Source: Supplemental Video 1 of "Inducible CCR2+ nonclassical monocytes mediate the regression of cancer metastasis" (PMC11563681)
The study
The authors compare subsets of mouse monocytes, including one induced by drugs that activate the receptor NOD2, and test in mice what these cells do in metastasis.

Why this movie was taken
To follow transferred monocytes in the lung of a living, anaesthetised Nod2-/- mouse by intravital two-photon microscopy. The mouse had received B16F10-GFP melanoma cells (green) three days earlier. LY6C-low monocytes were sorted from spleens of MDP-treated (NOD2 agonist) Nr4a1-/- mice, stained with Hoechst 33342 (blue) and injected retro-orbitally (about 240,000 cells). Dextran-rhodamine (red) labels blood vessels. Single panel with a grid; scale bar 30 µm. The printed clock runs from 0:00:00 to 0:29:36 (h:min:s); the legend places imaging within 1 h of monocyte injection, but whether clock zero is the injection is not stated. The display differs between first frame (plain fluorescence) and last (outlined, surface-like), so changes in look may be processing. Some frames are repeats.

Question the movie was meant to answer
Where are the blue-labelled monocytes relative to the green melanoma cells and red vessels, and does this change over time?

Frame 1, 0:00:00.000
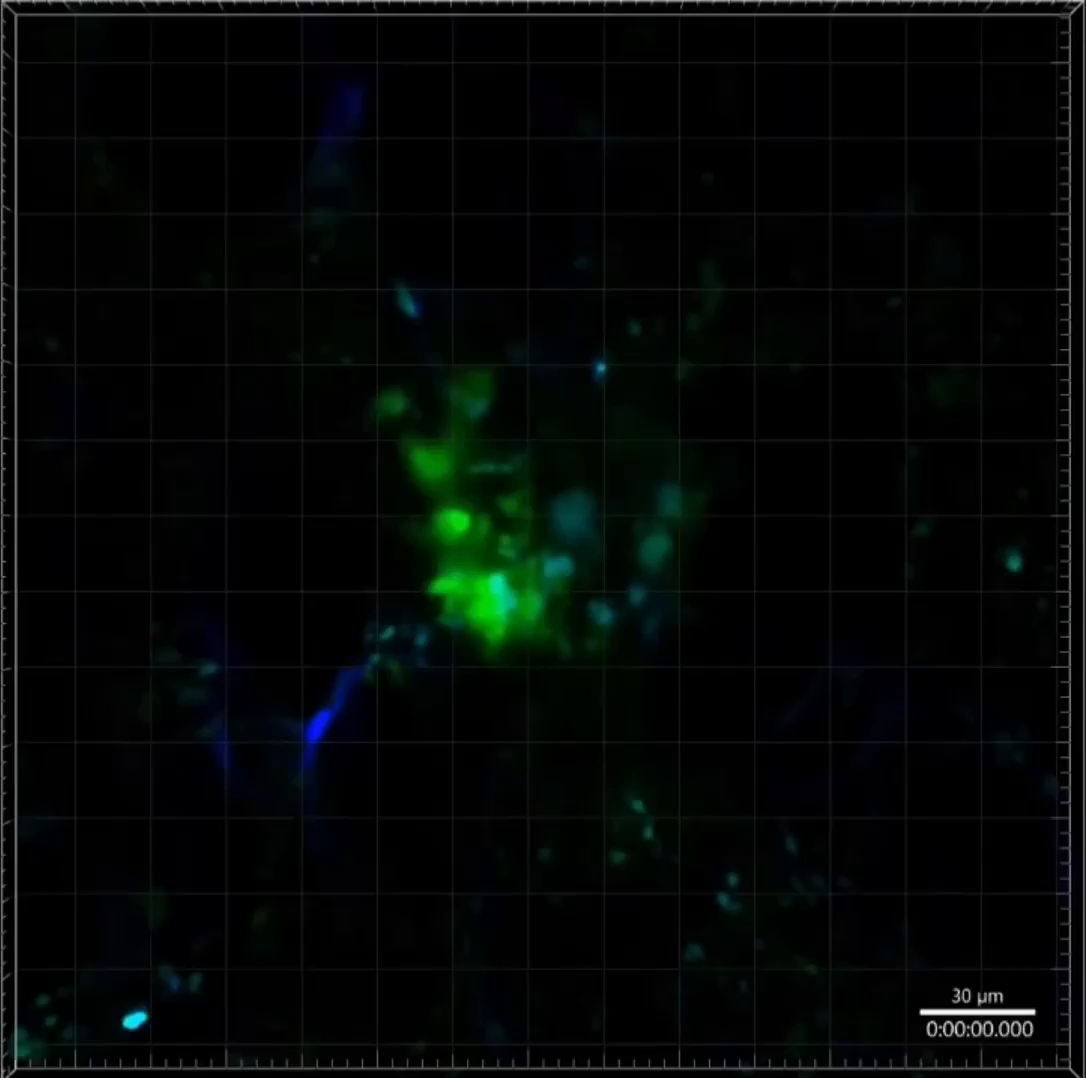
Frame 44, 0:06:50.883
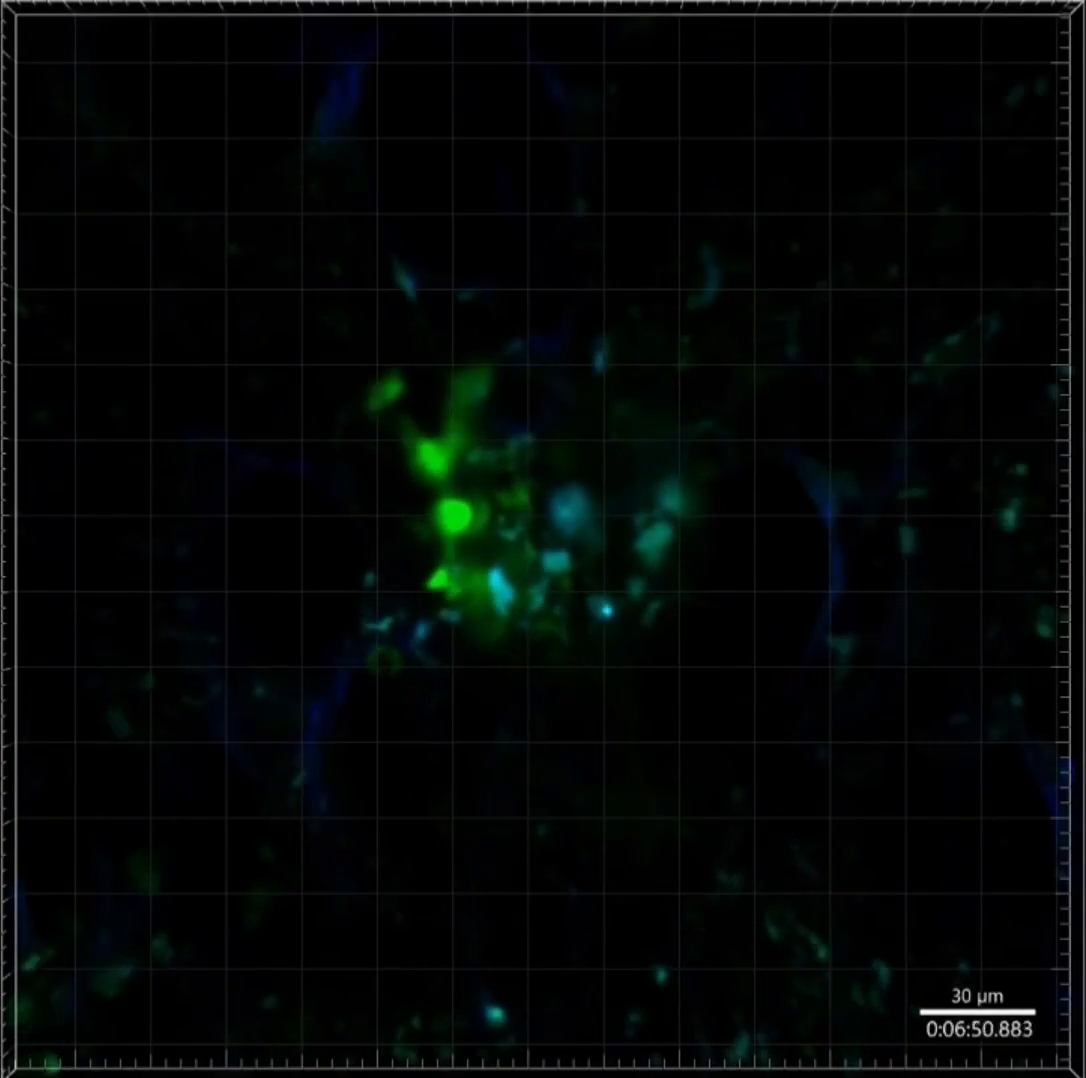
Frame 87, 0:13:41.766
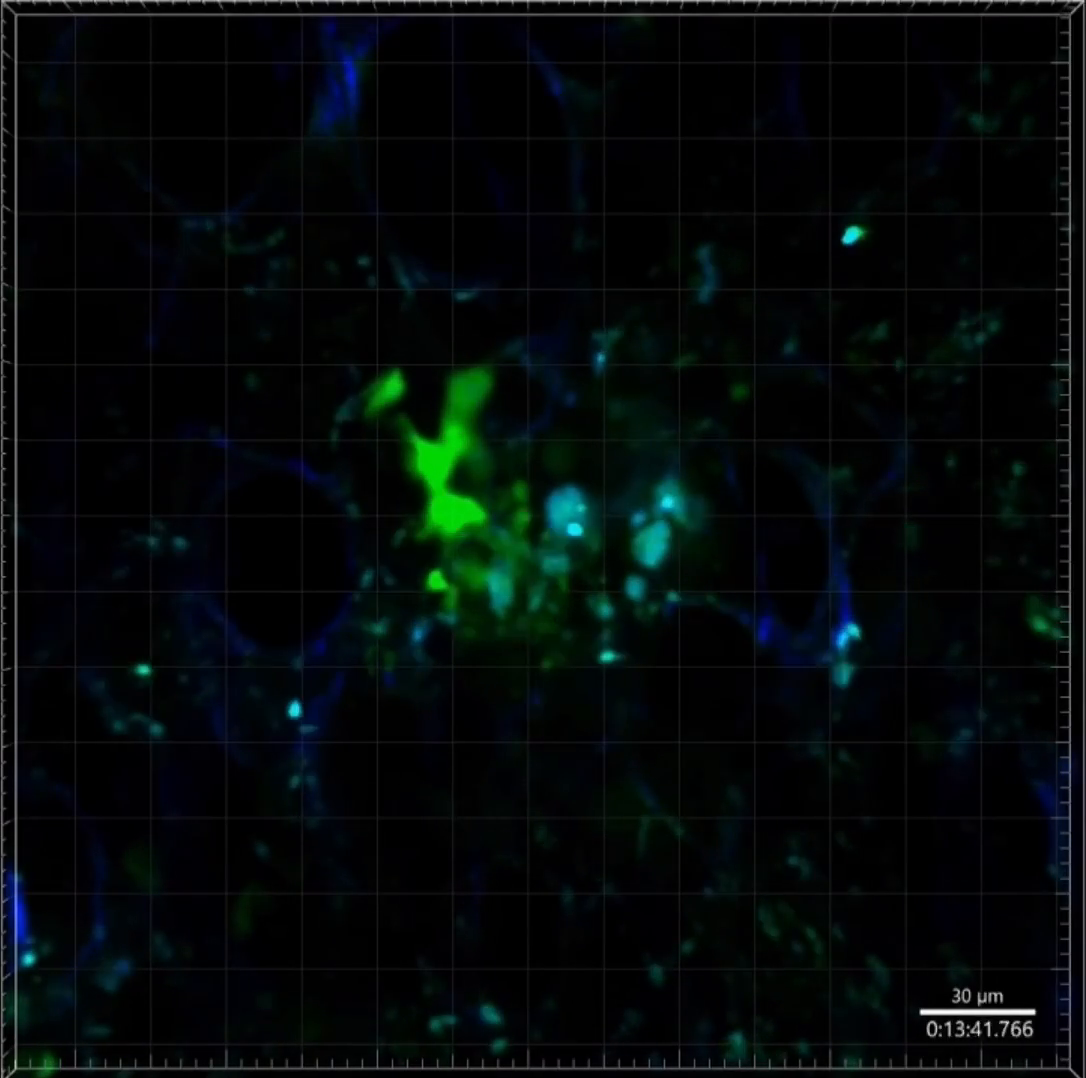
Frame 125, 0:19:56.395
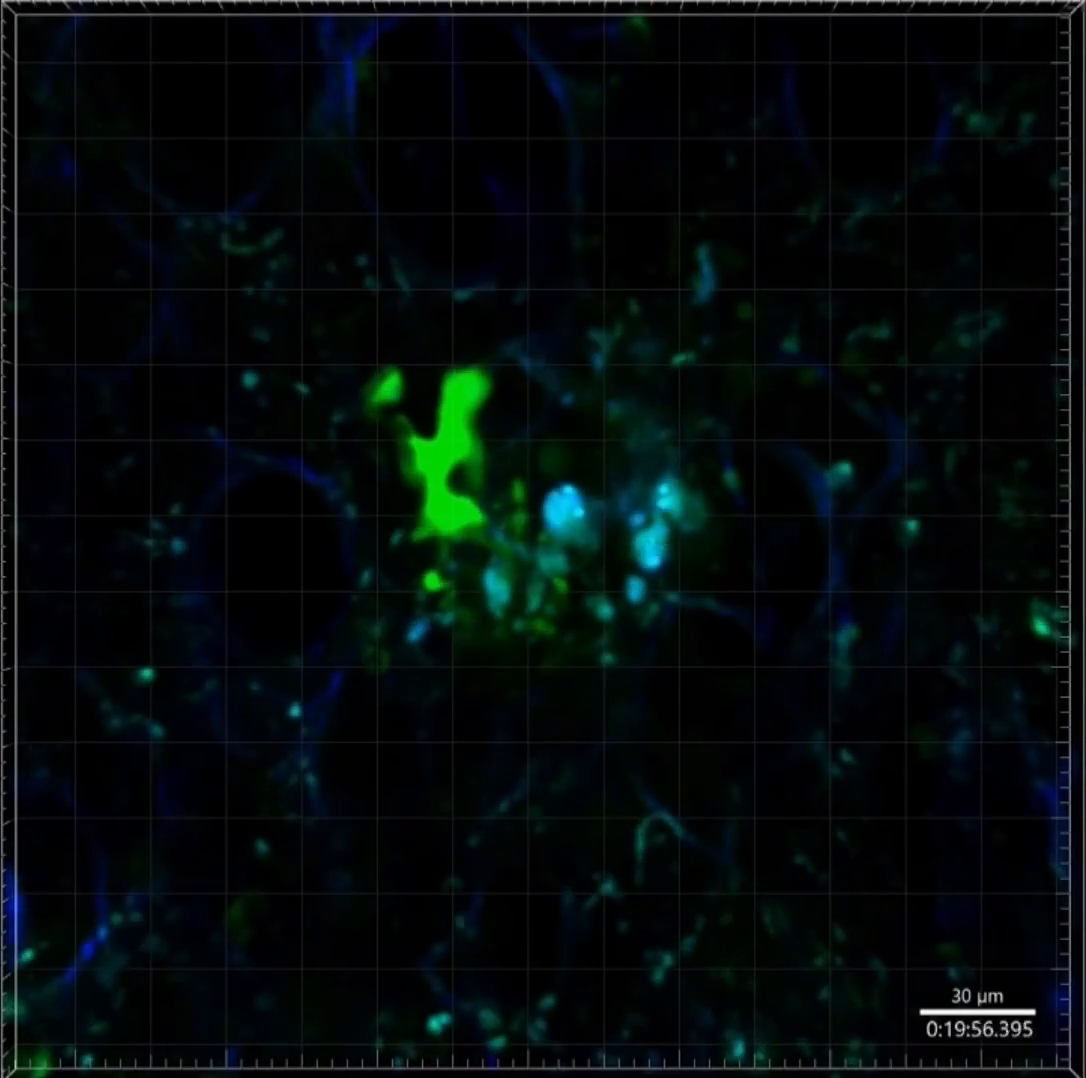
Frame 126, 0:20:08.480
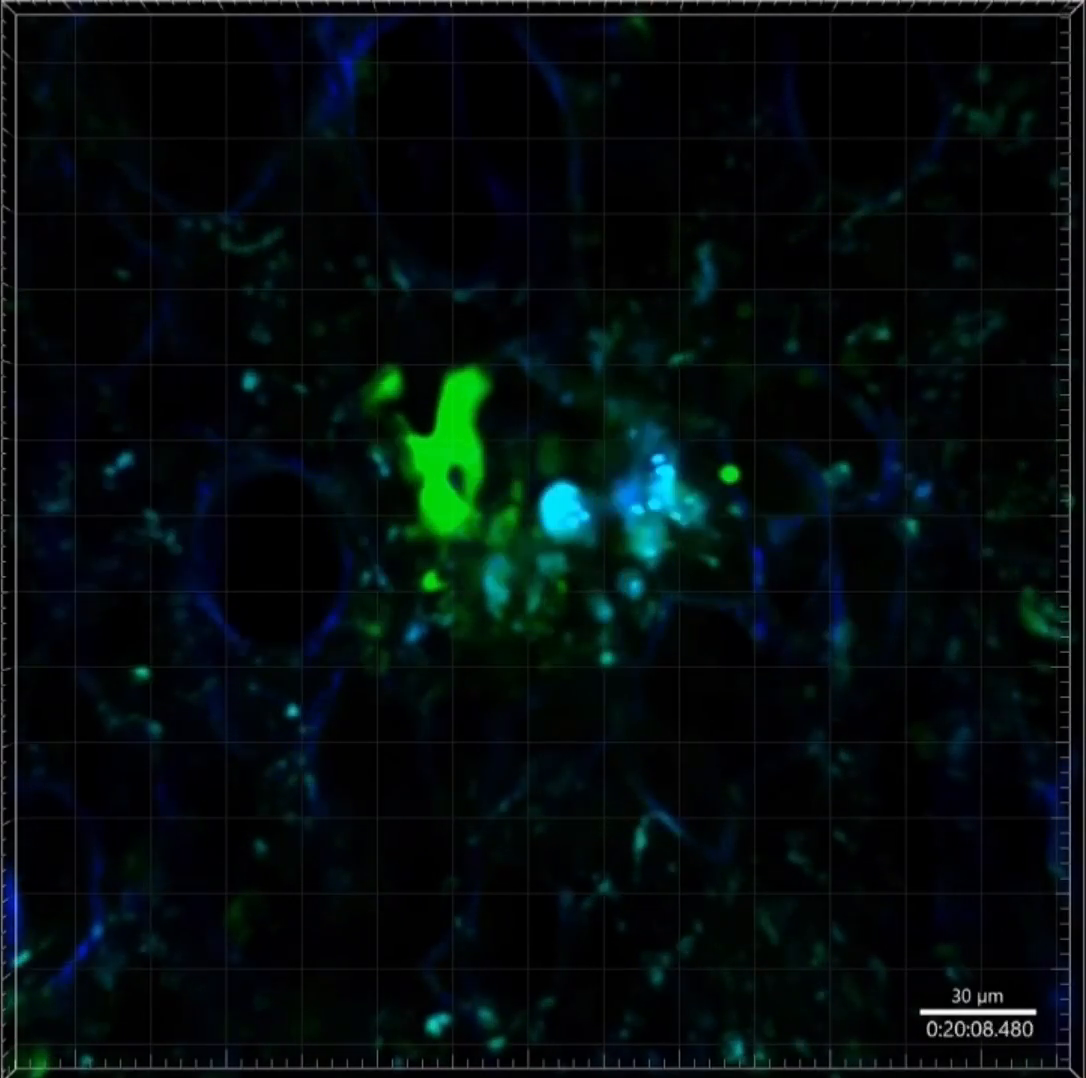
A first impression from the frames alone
Flank bodies shift from mixed GFP/Hoechst signal toward Hoechst while holding position. Seen: across the raw view the flank bodies go from dim and GFP-weighted to bright and Hoechst-weighted without moving. Hoechst-channel signal rises about sixfold in the flank, fourfold in the large body and threefold in the surrounding lung, while the elongated body in the tumour stays level or dims. Inference: a depth shift through one fixed object should scale both channels roughly alike, so a changing ratio would need another cause. Options are labelled cells accumulating above or below resident cells, Hoechst released by dying transferred cells and taken up by neighbours, or GFP cargo quenched in acidic phagosomes while Hoechst persists. GFP fluorescence is known to fall in acidic compartments. Display saturation and different sources of signal at different depths could also shift the ratio.

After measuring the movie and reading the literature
Brightening beside melanoma fits depth drift; hue unresolved
Four of four bodies beside one lung melanoma brighten in both colours while the unlabelled-looking tissue around them also brightens, which fits a drifting image depth, but a modest local shift from green toward blue remains that this single movie cannot explain.

The question is whether bodies beside a lung melanoma gain Hoechst or lose GFP over about 25 minutes. No z-stack, control mouse or second movie exists, so no cause can be tested directly.

The raw trend is seen in 4 of 4 bodies: blue rises 3- to 6-fold and green/blue falls. Green rises as well, 2.6- to 3.5-fold in 4 of 4. Acid quenching alone would lower green and simple dye uptake would raise only blue, so neither is the main event.

The brightening fits a change of imaged plane. Outside the tumour, 37 of 40 pure-blue wall pieces brighten, 29 of them at least 4-fold, and so do 72 of 81 cyan objects. I infer that the walls are dye-free second-harmonic fibres. Lower tumour cells dim while upper ones brighten and sharpen, and new airspaces appear. I put this at about 70%, not more. Wall and flank steps do not correlate (r -0.01), walls bright early fade, flank sharpness is flat, and in the reversible jump at 20:08 only 2 of 4 bodies brighten.

The hue is harder. The bodies lie on green haze from GFP tumour cells, and green is nearly a straight line of blue plus a constant (r2 0.96-0.99). That alone makes the raw ratio slide as bodies brighten, so the first reader's premise that depth preserves the raw ratio fails. But haze is not enough. The within-body slope of green on blue, which should be free of uniform haze, falls 13-38% in 4 of 4 bodies and rises in 3 of 3 tumour-side bodies. Ring subtraction agrees in 3 of 4 and reverses in the large body; at matched blue a drop over 5% is seen in 2 of 4. Brightening elsewhere does not bring this hue change: 0 of 8 lung objects. So a local shift probably remains in the flank, with its size depending on the method. Sources at different depths, arriving labelled cells, nonuniform haze, late clipping and dye transfer all remain possible.

The paper shows what appears to be this field in Figure 5D and reads it as accumulation. Blue, green and rhodamine all look brighter at 1 h and alveolar rings appear only in the later blue panel. It does not discuss the ratio, and its methods give no depth or filter details. Axial motion mimicking biology is a known hazard. I rate the brightening as most likely an artefact and the residual hue as undecided, at this one tumour only.

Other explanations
A. Two sources at different depths, including blue labelled cells arriving above or below greener bodies (about 12% as main cause of brightening; the leading candidate for the residual hue). For: residual is local to the flank; bluish material lies between bodies at frame 126. Against: no arrival tracked; outlines present from frame 1.
B. Hoechst leaking from dying cells into neighbours, about 6%. For: residual blue gain. Against: green rises in 4 of 4. Free dye is reported to enter within about 15 min, labelled fractions then constant. Untested here.
C. GFP quenched in acidic phagosomes, about 3%. Absolute green rises 2.6-3.5x in 4 of 4 bodies; the same measure does detect green loss in the lower tumour (95 to 25). A quench hidden under a depth gain is not excluded.
D. Display compression or clipping, about 6%. For: slopes flatten at high brightness. Against: lung specks do not turn bluer with brightness, and slopes fell in 3 of 4 before saturation.
E. Whole-field gain or editing, about 3%: opposed by tumour parts that dim.
Identity of the cyan bodies (Hoechst bleed-through, autofluorescence, GFP uptake) is untested.

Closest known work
Nearest: PMC11563681 (opened; the source). Same rise in Fig. 5D, read as accumulation. Left as new: only the channel-ratio measurement, with an undecided cause.
PMC7187339 (opened at passages): axial motion in intravital two-photon imaging can mimic biology, and lungs are hard to immobilise. Same kind of problem; no such dye-ratio case in the passages read.
PMC2246513 (opened at passages): free injected Hoechst enters cells within about 15 min, labelled fractions then constant; not labelled-cell transfer.
PMC8093439 (opened at passages): macrophages emit endogenous blue (466/40 nm) and green (514/30 nm); other tissues.
PMC6886781 (abstract only): multiphoton bleed-through gives false positives.
PMC4869713 tried, not available.

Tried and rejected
Withdrawn from my first draft: that haze and offset account for nearly all of the hue shift; the within-body slope falls in 4 of 4. Also narrowed: the 20:08 jump as a full model of the change, since only 2 of 4 bodies brighten in it. Rejected as main cause: GFP quench (green rises in 4 of 4), universal display curve (lung specks; 0 of 8 brightening lung objects turn bluer). Failed or weak: step correlation of walls and flank (r -0.01) and flank sharpness (flat). Regression on time at given blue gave positive time terms in 4 of 4 bodies (partial r 0.25-0.43), i.e. against progressive green loss, and in conflict with the slope test.

